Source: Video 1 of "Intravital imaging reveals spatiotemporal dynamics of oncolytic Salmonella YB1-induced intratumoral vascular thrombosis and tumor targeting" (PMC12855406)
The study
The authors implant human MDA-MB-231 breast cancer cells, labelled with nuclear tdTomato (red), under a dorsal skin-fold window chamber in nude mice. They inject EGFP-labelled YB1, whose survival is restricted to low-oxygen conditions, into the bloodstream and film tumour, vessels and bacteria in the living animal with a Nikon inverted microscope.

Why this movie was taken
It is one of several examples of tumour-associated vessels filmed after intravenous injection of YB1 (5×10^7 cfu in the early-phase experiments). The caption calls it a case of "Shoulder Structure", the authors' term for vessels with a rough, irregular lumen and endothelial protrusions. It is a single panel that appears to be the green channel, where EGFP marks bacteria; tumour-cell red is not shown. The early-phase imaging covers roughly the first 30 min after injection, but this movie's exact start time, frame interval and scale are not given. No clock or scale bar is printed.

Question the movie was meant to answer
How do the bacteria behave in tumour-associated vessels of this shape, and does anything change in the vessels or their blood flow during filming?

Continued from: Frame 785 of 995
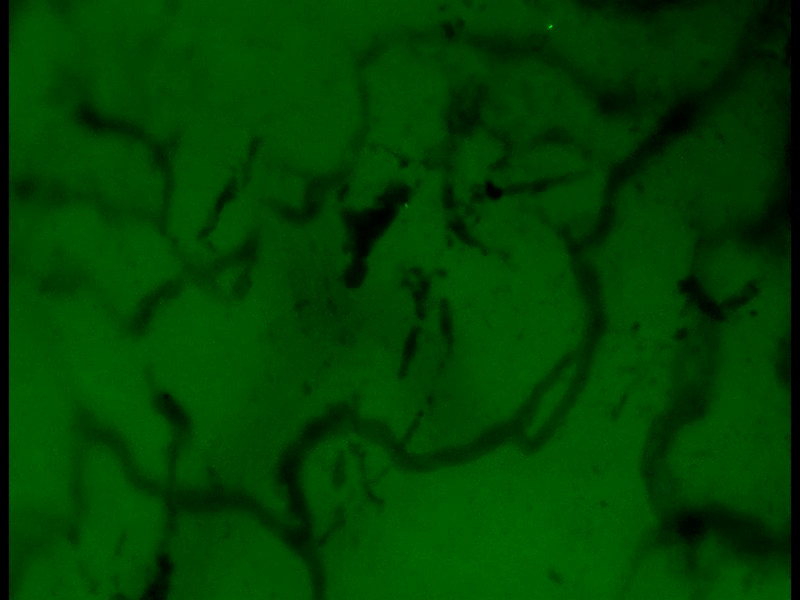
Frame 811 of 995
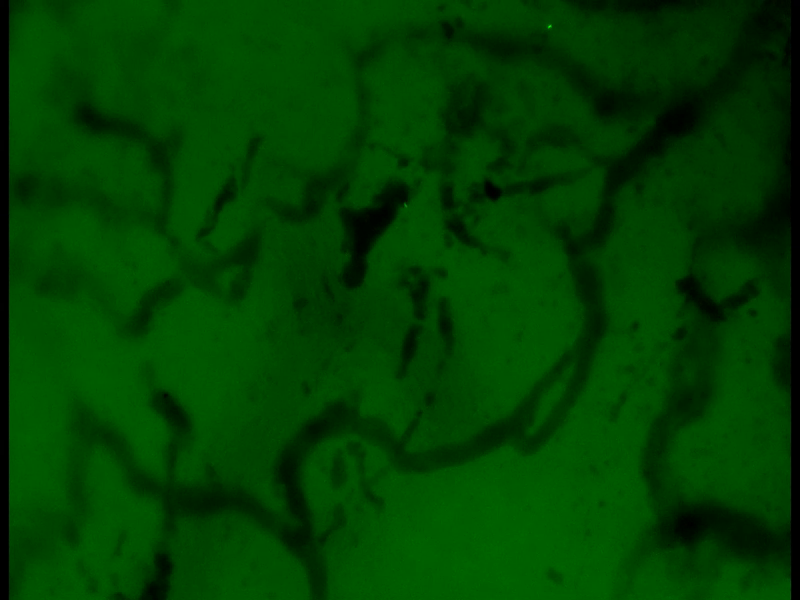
Red-cell delivery along the right-hand route is full again within a few frames, so the dip just seen was only a gap in the stream. The arched capillary is linked to the right-hand vessel through almost the whole interval, and the upper vessel's column beyond the fixed YB1 is dark again by the end. Recovery beside an unmoved bacterium argues against YB1 blocking that vessel. The small left loop's outer limb also carries red cells, and one bacterium-like point is seen in it.

A new bright YB1 appears beside the junction at the far-right vessel's lower end, creeps slightly away along its lower side for about ten frames, fades and is gone. The creep is about twenty times slower than bacteria carried up the far-right vessel itself. Such slow passage suggests a sluggish small branch, flow near the wall or brief, weak contacts rather than firm arrest, and it may have moved out of focus instead of being carried off.

The plug in the large central vessel barely changes, and both retained YB1 hold position. Retention in view therefore remains rare and selective.

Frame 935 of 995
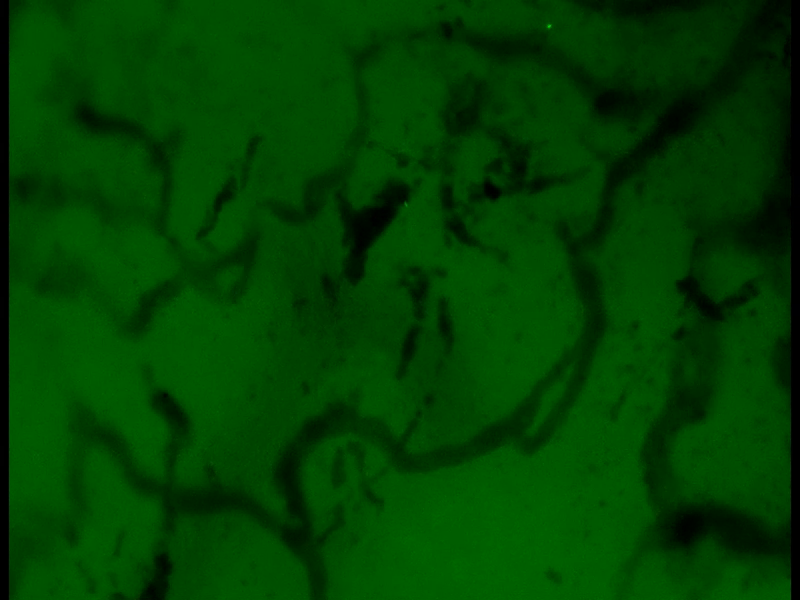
A second vessel now fails in much the same way as the central one. The arched capillary carries red cells into the right-hand vessel until about frame 890. Its right side then clears within a few frames, and the remaining column retreats leftward and packs into dense, irregular clumps beside the dark clump at its other end. The bacteria seen earlier all ran the opposite way, so this looks like a true reversal, probably a small change in pressure at one end, although contraction of an aggregating column could add to it. The clumps are probably packed red cells, not new vessel or proven clot.

A bright YB1 shows how slack the cleared mouth of the central vessel has become. It arrives along the lower vessel, turns into the mouth, lingers for several frames, then drifts back toward the lower vessel and is gone. Earlier a YB1 ran up this vessel; this one is not drawn in, as expected of a slow eddy beside a faster stream.

Higher up, sparse red cells still creep toward the plug and gather as a small clump beside its lower tip, and the plug sends a thin finger up from its left edge. Another YB1 climbs the far-right vessel, which therefore still flows. Both retained YB1 stay fixed, and none is visible at the newly packed clumps, so this reversal needs no bacterial blockage.

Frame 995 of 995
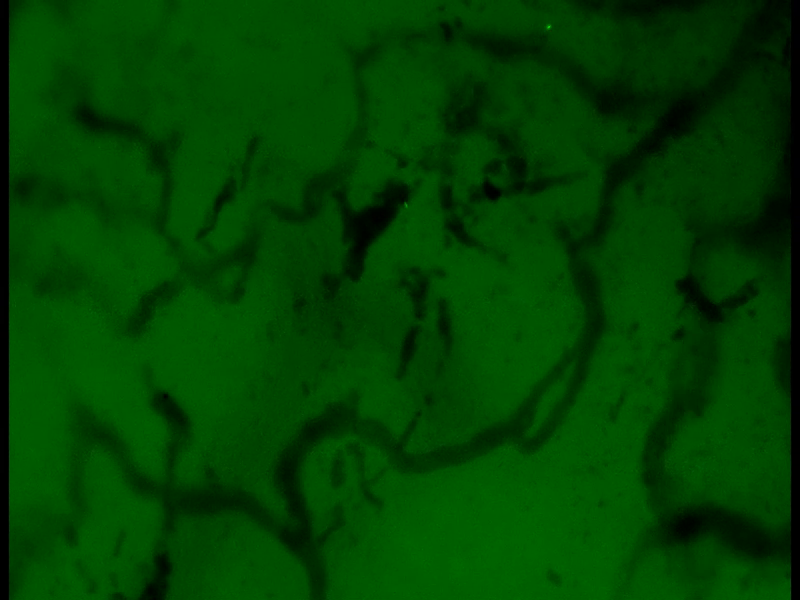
Both failed routes stay closed to the end while their neighbours keep flowing. The clumps in the upper arched capillary persist but loosen around a clearer centre, and the rest of that capillary stays clear, so the red cells packed there have not been washed on. The plug in the large central vessel narrows slightly at its tip without moving, the small clump beside it thickens as a few more red cells creep up, and the vessel ends without recovered flow. A seeping red-cell plug remains likely but unproven.

YB1 still pass by. One bright bacterium drifts over about six frames through a tiny capillary just beneath the lower looping vessel and back to its edge, far more slowly than bacteria in the larger vessels. Another climbs the far-right vessel quickly, past a small pale patch that keeps the same place from view to view. That fixed patch could be a tissue pillar or a split in the lumen, while the paler column around it probably means fewer red cells arriving. The small left loop's outer limb thins again.

The two retained YB1 never leave. Over the movie, a few bacteria are held while many pass, and two routes lose flow without visible bacterial build-up; whether unseen bacteria or host responses contribute cannot be judged here.

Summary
Tumour vessels carry red cells, plasma and injected YB1 through shared lumens; red cells probably appear dark because haemoglobin absorbs light. A stalled capillary cluster on the left restarts near frame 45, and one-way groups of red cells run through it afterwards. YB1 show steady directions elsewhere: along the arched capillary into the right-hand vessel, up the far-right vessel, and along the lower looping vessel.

The large central vessel changes most. Blood runs up it throughout, first at about one vessel width per frame. A plug darkens at its irregular upper end from about frame 115. Plasma pockets enter from below at about 440 and 495, each slower than the last, while red cells pack at the top. By 565 the stretch below is almost clear, and a dwindling trickle still creeps upward at 995. The arched capillary reverses and packs near 890.

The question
The movie answers this partly. Most visible YB1 pass through: roughly 30 brief passages, a minimum. Two are held. One, from the first view, sits just outside the upper vessel's red-cell column, so whether it is inside a lumen is unclear. The other appears beside the central plug at frame 169, slides with its edge, then stays. No build-up follows.

Blood flow clearly changes, while major vessel courses persist. The central plug was already growing before its YB1 appeared, which argues against that bacterium starting it but does not exclude unseen ones. Without endothelial, platelet or plasma labels, or an uninfected control, neither wall protrusions nor bacterial responsibility can be established.

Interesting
1. The central vessel seems to act as a filter: red cells accumulate while plasma seeps on. Slower flow would make it draw still fewer red cells, since these favour the faster branch (PMC11480766). Confidence is high for direction and slowing, moderate for the plug, low for its composition. Plasma dextran with platelet and fibrin labels could test this.

2. The authors' normal-vessel movie also shows a side vessel losing and regaining its red cells, so a gap alone is not peculiar to these tumour vessels; failure to recover in view is the difference here. In mouse colon tumours, intravenous Salmonella raised TNF-α and blood accumulated in the tumour over hours (PMC2724709). No such spill is evident here. Confidence that bacteria caused this failure is low; filming before and after YB1 or vehicle would test it.

3. Bacteria enter the central vessel early, but a YB1 at its mouth near frame 823 lingers and drifts away. Plugging may therefore starve this route of new bacteria as well as red cells. Confidence is moderate, from one early and one late bacterium; inert beads injected at each stage could test it.

